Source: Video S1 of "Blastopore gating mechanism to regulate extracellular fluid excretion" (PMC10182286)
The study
The authors ask how early Xenopus laevis embryos, which have no functional muscle yet, handle the fluid in the archenteron (the embryonic gut cavity). They use live imaging, pressure measurement and physical or drug perturbation. The blastopore is the slit-like opening of the archenteron at the posterior end of the embryo.

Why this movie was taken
It is part of the basic description of untreated embryos during neurula stages. Cells are green (fluorescent dextran injected at the 2-cell stage); extracellular fluid is magenta (10 kDa Alexa Fluor 568-dextran injected into the archenteron at about stage 14). Title cards separate the parts. First part: lateral views, an embryo with the vitelline membrane (a glycoprotein-rich covering) above and one without it below. Second part: a closer view of the blastopore, vitelline membrane removed beforehand. The printed clock is in minutes; its zero was set by the authors afterwards and is not the start of filming. Frame interval and scale for the movie are not stated.

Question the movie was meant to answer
What happens to the archenteron fluid and to the blastopore over time, and does the vitelline membrane make a difference?

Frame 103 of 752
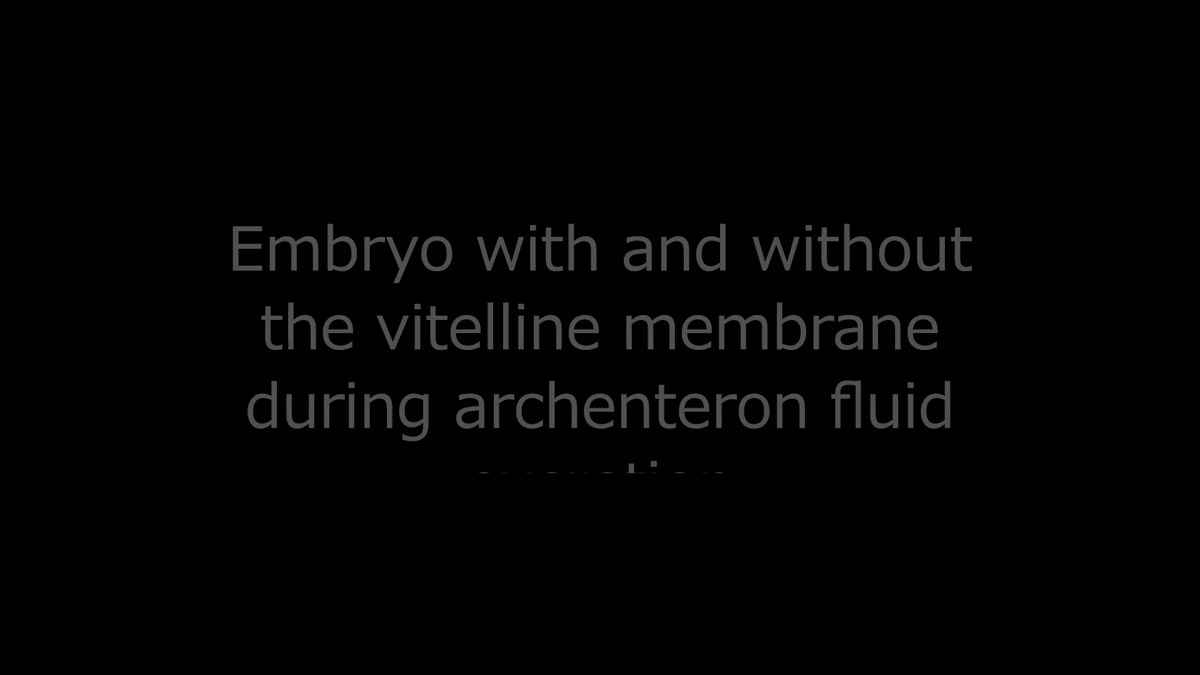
The Xenopus neurula encloses its archenteron, a fluid-filled gut cavity lined by endoderm and wrapped in mesoderm and ectoderm, which opens to the outside only through the blastopore at the posterior end. In amphibian embryos generally, epithelia pump ions and water follows by osmosis, so the cavity can inflate and hold pressure as long as tight junctions and a narrow blastopore limit leakage. Without functional muscle, any release has to depend on that pressure, on tension and contractility in the surrounding tissues, and on how the cells around the blastopore resist opening. The vitelline membrane encloses the whole embryo from outside; it could confine its shape, and could also trap fluid that leaves.

The injected 10 kDa dextran reports where archenteron fluid goes, since it should cross intact junctions poorly, while the dextran inside the cells outlines the tissue. Comparing embryos with and without the membrane asks whether that outer shell is needed for fluid handling.

No embryo is visible yet, so its physiological state cannot be judged: the frame is a title card announcing the comparison during archenteron fluid release (the clipped last word is probably "excretion"). That is the authors' label; whether fluid leaves, and by which route, remains to be seen.

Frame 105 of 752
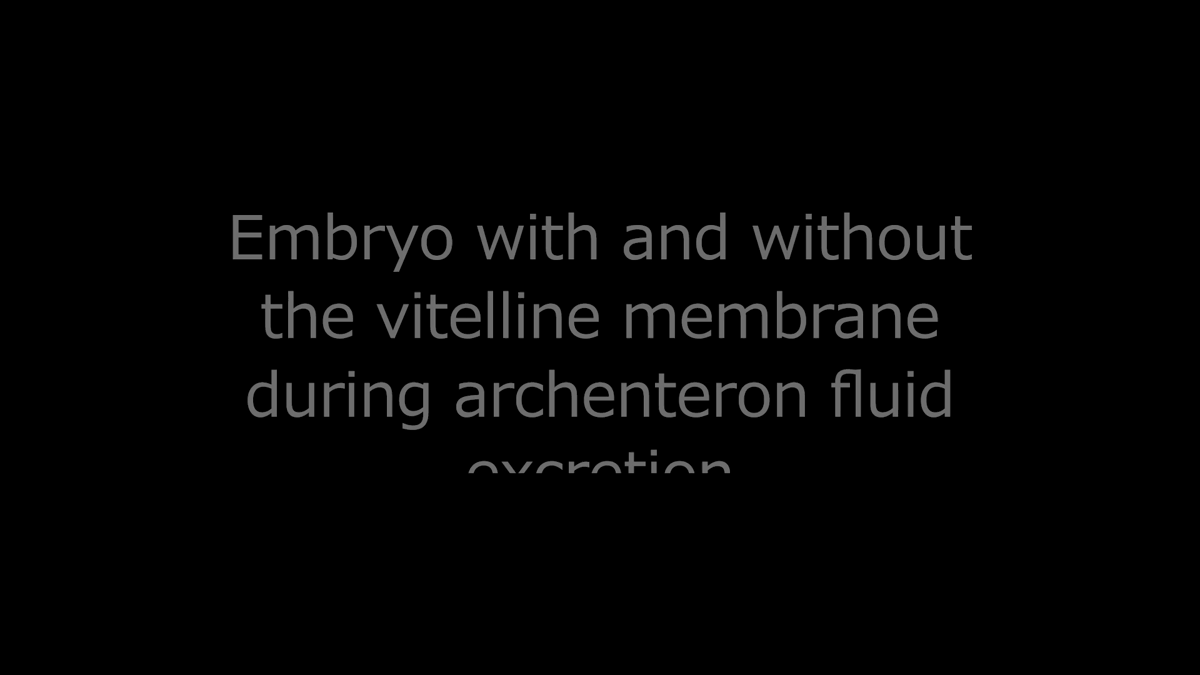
Neither embryo is in view yet, so this interval says nothing new about the archenteron or blastopore; the title card is still coming up. Its last word now reads clearly enough as "excretion", which settles the earlier guess about the wording but is not evidence that fluid leaves.

The word does set a testable claim. Excretion implies that archenteron fluid passes out of the embryo, so the injected dextran should appear outside the body, most likely at the blastopore, as the cavity shrinks. If fluid were instead resorbed across the endoderm or shifted into another internal space, the cavity could shrink with no dextran appearing outside. If the vitelline membrane holds back released fluid, dextran should linger around the embryo that keeps it and disperse from the one without it.

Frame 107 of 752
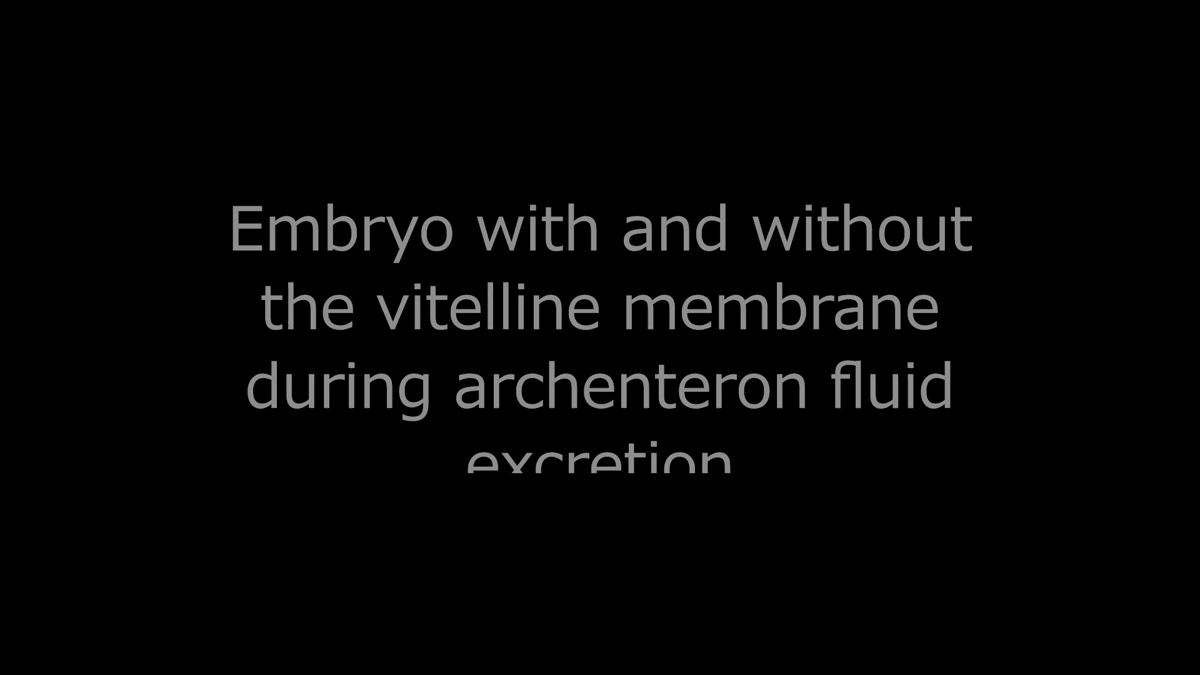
The embryos are still out of view, with the title card only coming up further, so this interval carries no information about the archenteron, the blastopore or the vitelline membrane. No biological time can be read from it either, and the predictions about where the dextran should go stand untested.

One caution for when the embryos appear: the title places both of them "during" excretion, so the sequence may open with fluid release already under way. The first view of each embryo should therefore not be taken automatically as a resting, fully inflated state. The size of the dextran-filled cavity, and any dextran already outside the posterior end, will be needed to judge where each embryo stands.

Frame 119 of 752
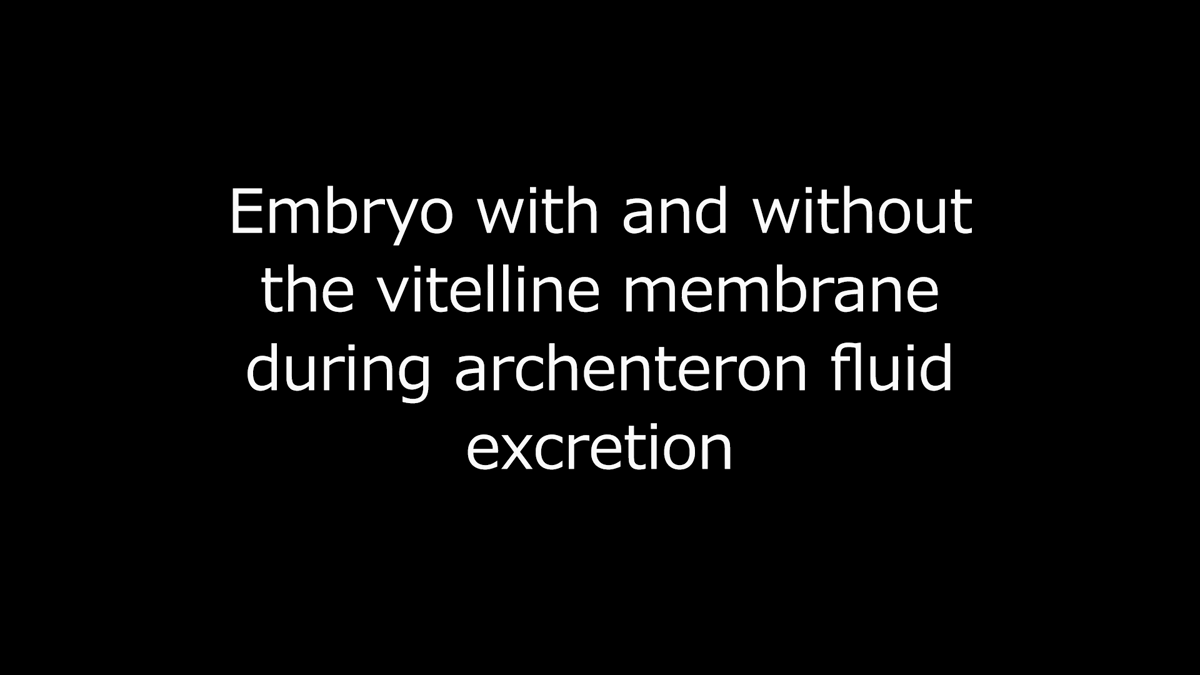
The embryos remain out of view while the title card finishes appearing, so the archenteron, the blastopore and the effect of the vitelline membrane are still unobserved. The complete title confirms the wording read earlier and adds no evidence about the route or timing of fluid loss.

One further point bears on reading the comparison. Removing the vitelline membrane takes away both a possible barrier to released fluid and a possible mechanical constraint, so the unwrapped embryo could change shape more freely as its cavity volume changes. A difference in body outline alone would therefore not show that the two embryos handle fluid differently; the stronger test is whether the dextran-filled cavity shrinks in both, and whether dextran leaves from the same place. With apparently one embryo per condition, a difference in timing could also be ordinary variation between embryos.

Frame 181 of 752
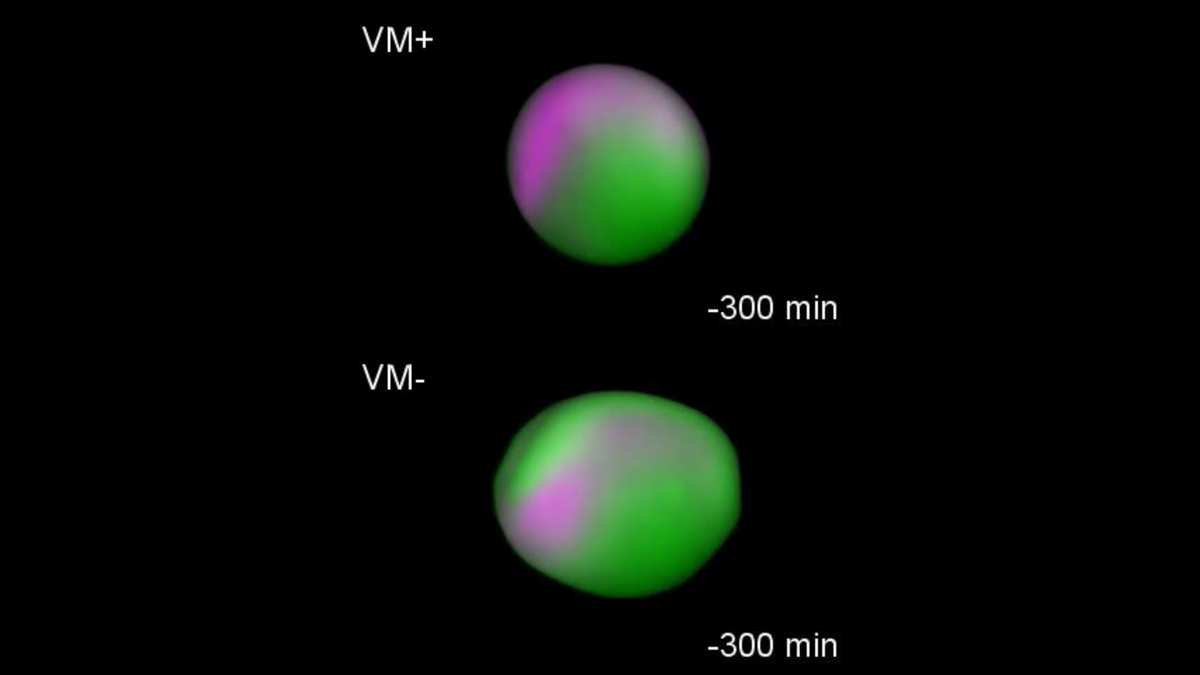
Both embryos hold their archenteron fluid at -300 min: the 10 kDa dextran is concentrated in a broad chamber at one end and continues as a fainter band over the large yolky endoderm. This fits a neurula archenteron, wide anteriorly and narrowing under the dorsal side toward the blastopore, so the brightest end is probably anterior and the blastopore probably lies at the opposite end. Tight junctions and a nearly closed blastopore probably keep the fluid in. No plume leaves either embryo, although a thin layer of dextran beneath the vitelline membrane cannot be excluded.

The wrapped embryo is almost spherical, while the unwrapped one is longer and more angular, which suggests that the membrane constrains body shape. The bright strip of tissue beside the unwrapped embryo's chamber may be a thickened neural fold partly masking the fluid, so the smaller dextran patch does not by itself mean a smaller cavity. The earlier worry that filming starts mid-release finds no clear support here.

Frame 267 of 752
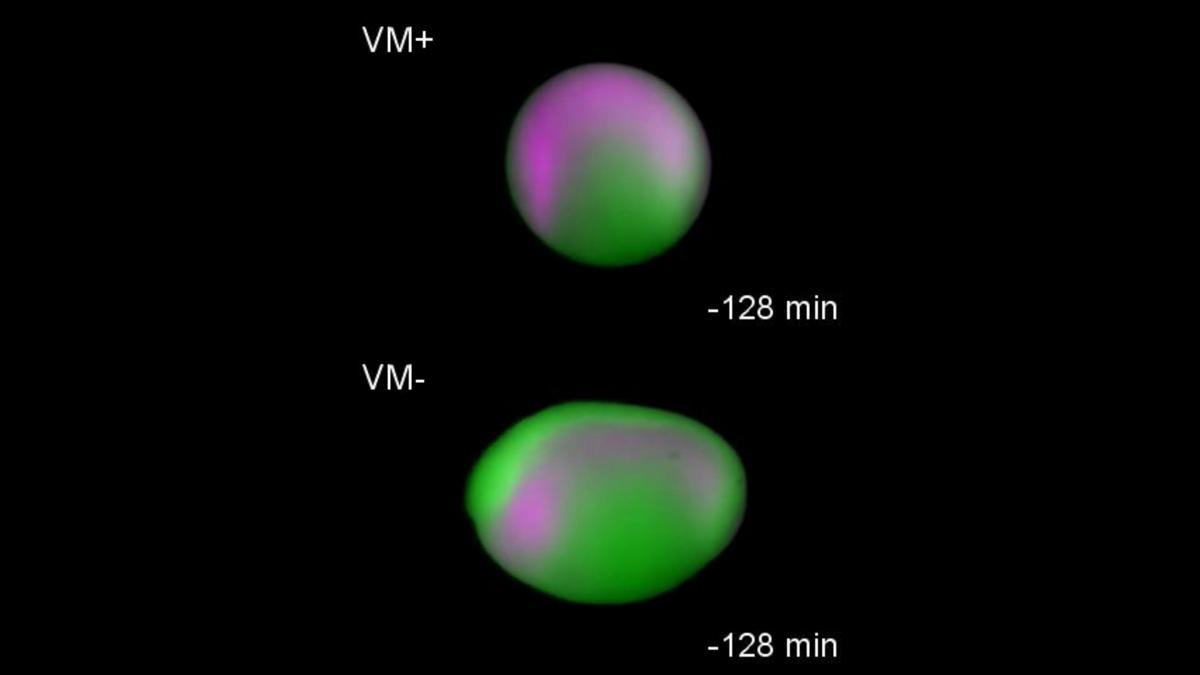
Both embryos appear to keep their archenteron fluid while the body axis forms around it, with no dextran plume leaving the posterior end by -128 min. The anterior patch of dextran narrows as the dorsal band becomes clearer and bends down around the posterior side of the yolky endoderm. The fluid is therefore probably being redistributed toward the blastopore end as the tissues reshape the cavity, although thinning of the overlying tissue or a slight turn of the embryo could also make that dextran easier to see. Slow loss cannot be excluded, since volume is not measured here.

The unwrapped embryo lengthens steadily and flattens dorsally, while its bright anterior tissue bulges forward, which supports reading it as neural tissue of the forming head. In Xenopus, convergent extension of notochord, somites and neural plate drives such elongation. The wrapped embryo stays round, but its dextran also arches around the yolk, so the membrane constrains outer shape without preventing this internal rearrangement.

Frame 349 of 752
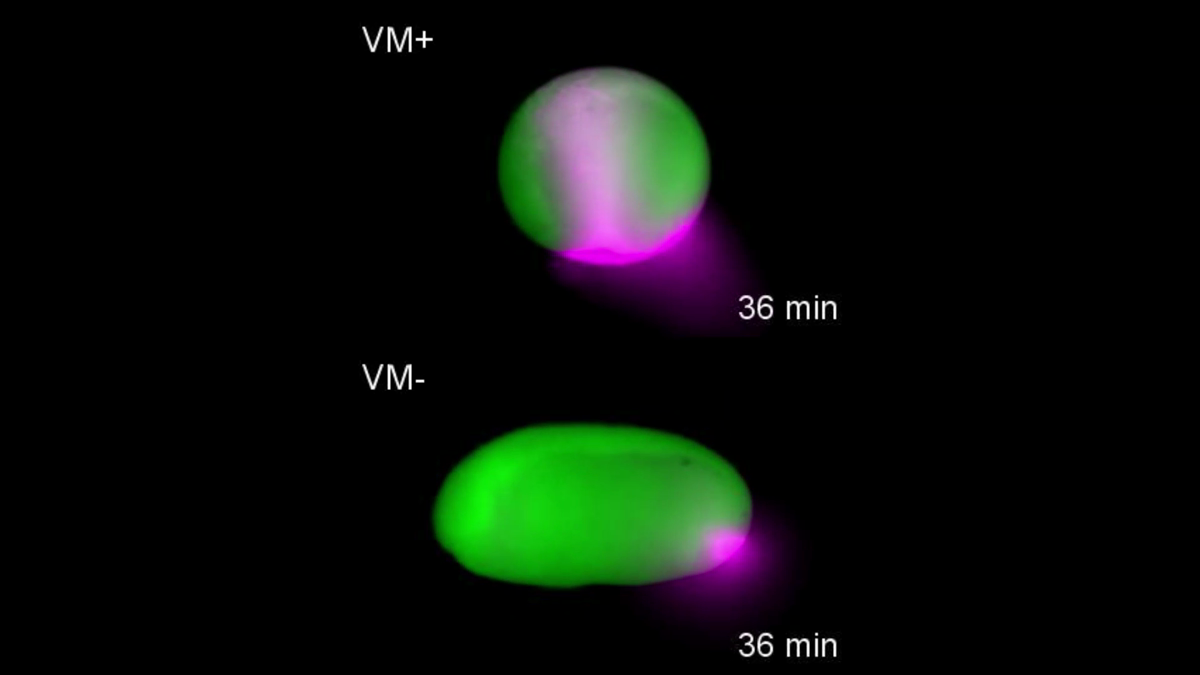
Both embryos now excrete archenteron fluid from the posterior end. Until 0 min the fluid stays inside while dextran fades anteriorly and builds up near the blastopore, supporting the earlier idea of a posterior shift. Between 0 and 4 min dextran first collects at a small posterior-ventral site in both, almost certainly the blastopore. In the unwrapped embryo the anterior and dorsal cavity then loses most of its signal by 28 min, a plume spreads outside and the body becomes about a tenth shallower by 36 min, which argues against resorption as the main route. Lengthening stops meanwhile, probably because lost volume offsets axis extension.

This slow redistribution followed by rapid emptying suggests that the blastopore seal yields once pressure exceeds its resistance, with tissue tension then driving outflow; active opening by surrounding cells remains possible.

The vitelline membrane is not needed for release. In the wrapped embryo dextran runs beneath it from the blastopore and by 16 min forms a band over the flank, probably perivitelline fluid. A plume is clear beyond the membrane by 12 min, only about 4 min later than in the unwrapped embryo, so the membrane delays dispersal without preventing it; whether dextran crosses it or leaves through a gap is not shown. Matching onsets just after zero may simply reflect clock alignment.

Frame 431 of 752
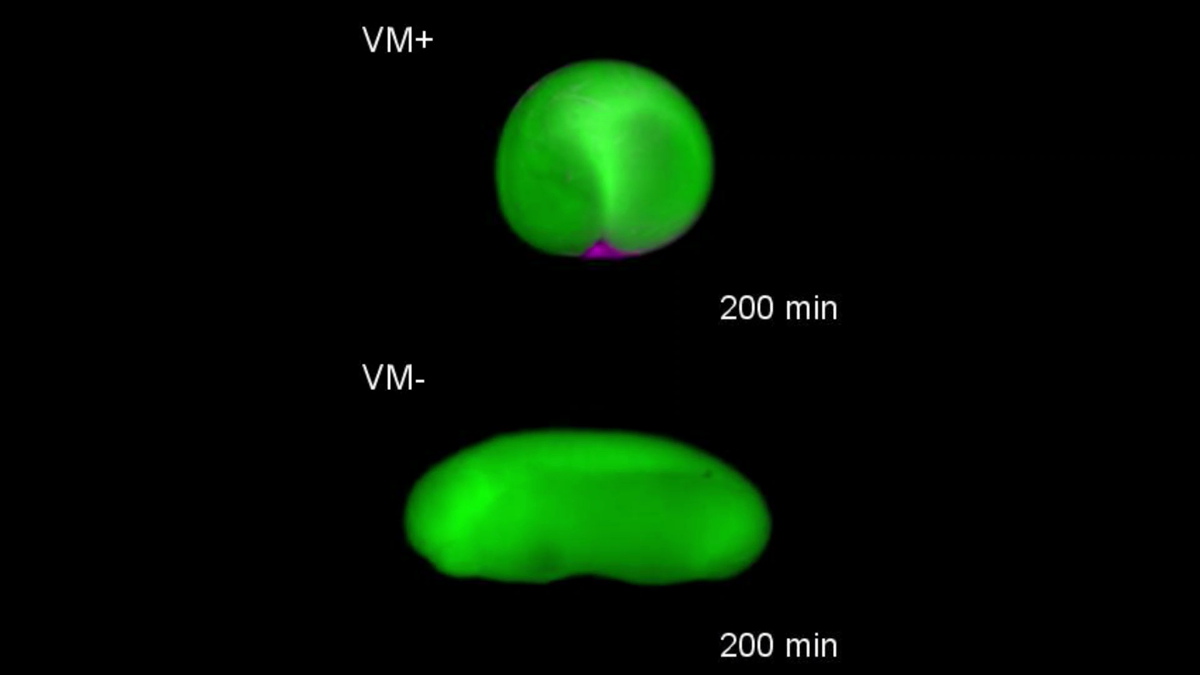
Both embryos finish their main discharge, and axis elongation, which had stalled during emptying, resumes with little labelled fluid left inside. In the unwrapped embryo the plume is faint by 64 min and gone by 92 min, leaving only a speck near the blastopore. The pressure driving outflow has probably dissipated as the cavity emptied, although the blastopore may also have resealed. No second plume follows, but with the tracer gone, refilling with unlabelled fluid would be invisible. Body length stays nearly constant until about 60 min, then grows by about 15% to 200 min while depth changes little, so extension no longer has to contend with a shrinking cavity. The ventral side becomes concave, probably because the axial tissues keep extending as the yolky belly is reshaped.

In the wrapped embryo the plume fades more slowly, keeping over half of its peak signal at 60 min against about a fifth in the unwrapped one, and the band fades to reveal bright tissue tapering toward a notch. Dextran persists in that notch, following the round outline, and shrinks only gradually. It is therefore probably perivitelline fluid held under the vitelline membrane where the confined embryo folds, supporting delayed dispersal rather than failed release.

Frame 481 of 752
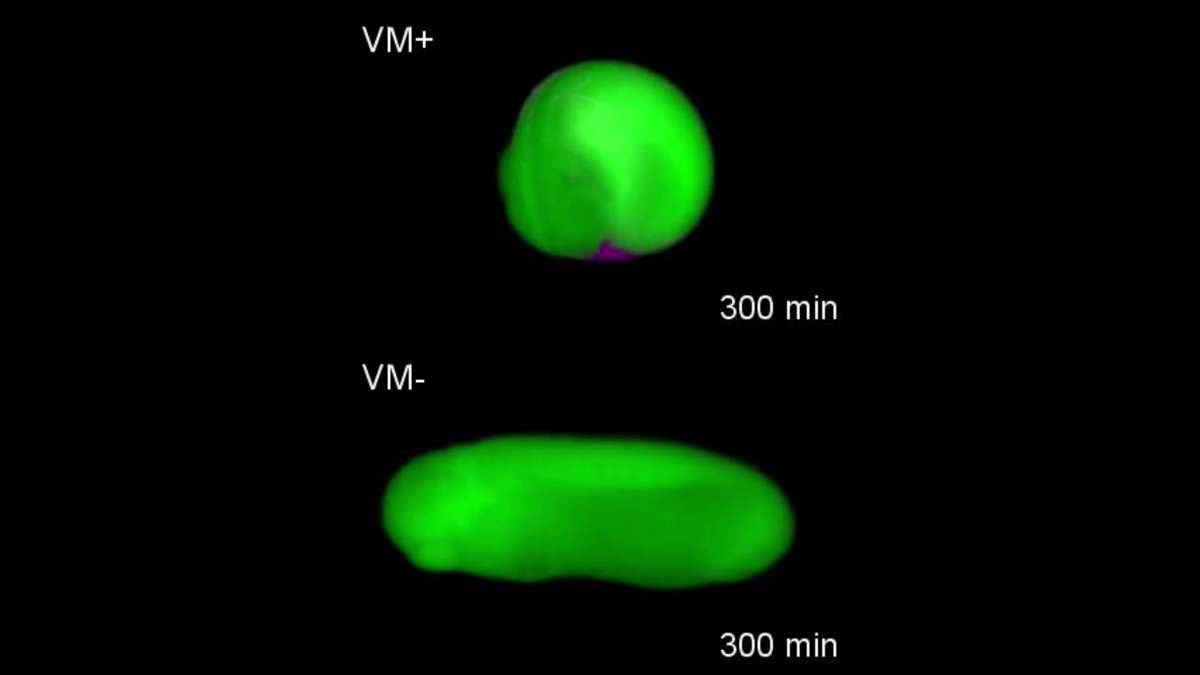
Both embryos have moved on to building the tailbud-stage body, with no second release of labelled fluid. The unwrapped embryo lengthens steadily by roughly a tenth while becoming slightly shallower, so axis extension continues after the archenteron has emptied and does not need its earlier inflation. Faint transverse repeats can be made out in its dorsal band by 300 min, possibly somites, but they lie near the limit of what this magnification resolves. The head gains relief, and a rounded swelling separates at its anterior-ventral end, probably the cement gland.

The wrapped embryo develops too: from about 250 min its outline draws inward beside a growing lateral bulge with neighbouring ridges, probably head structures, though the view leaves their identity uncertain. The dextran in its notch stays in place and only dims, as expected for fluid trapped outside the tissue and slowly escaping or bleaching. The absence of new plumes still cannot exclude later release of unlabelled fluid.

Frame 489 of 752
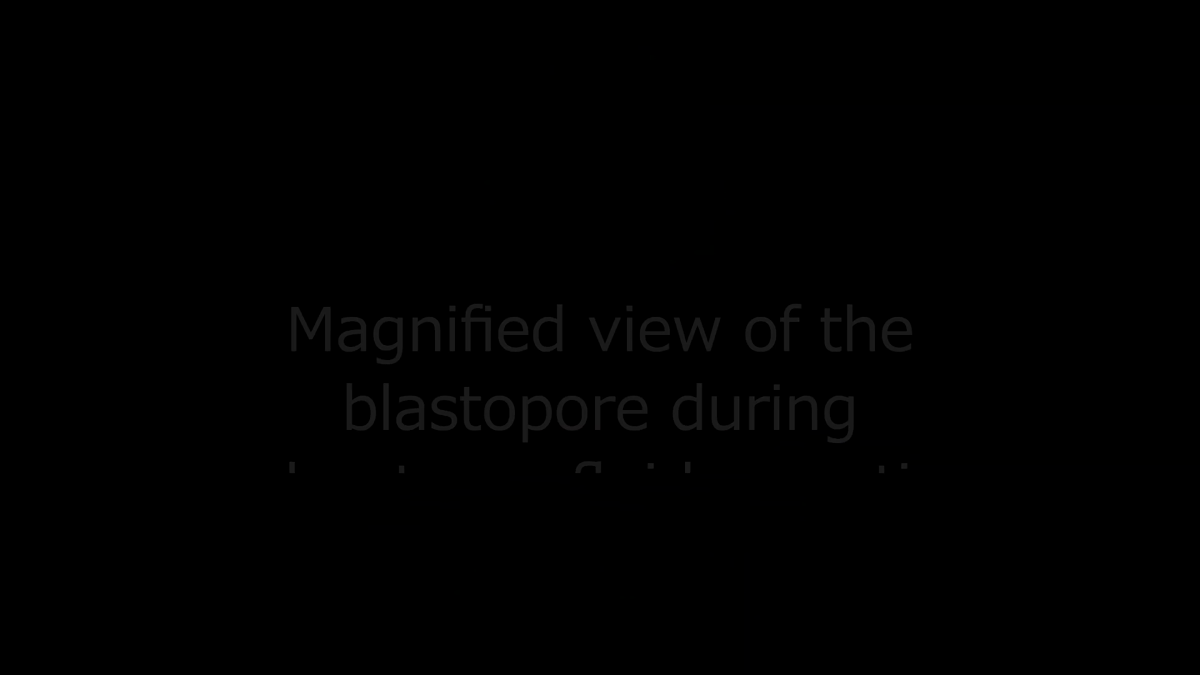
The embryos are out of view while a title card introduces the magnified look at the blastopore, so this interval adds nothing about fluid or tissue. The lateral series ended at 300 min with both embryos emptied of most labelled fluid and no second plume seen.

The closer view can address what the lateral one left open: whether the blastopore itself is the exit, and how it opens. If pressure forces a passive seal, dextran should gather just inside the blastopore and its lips should part as fluid passes, then close again as the cavity empties. If the surrounding cells open it actively, the lips might widen or change shape before any dextran emerges, although imaging alone may not separate the two. It could also show whether the blastopore reseals after discharge, and whether release comes as one event or several. With the vitelline membrane removed, escaping dextran should disperse rather than linger.

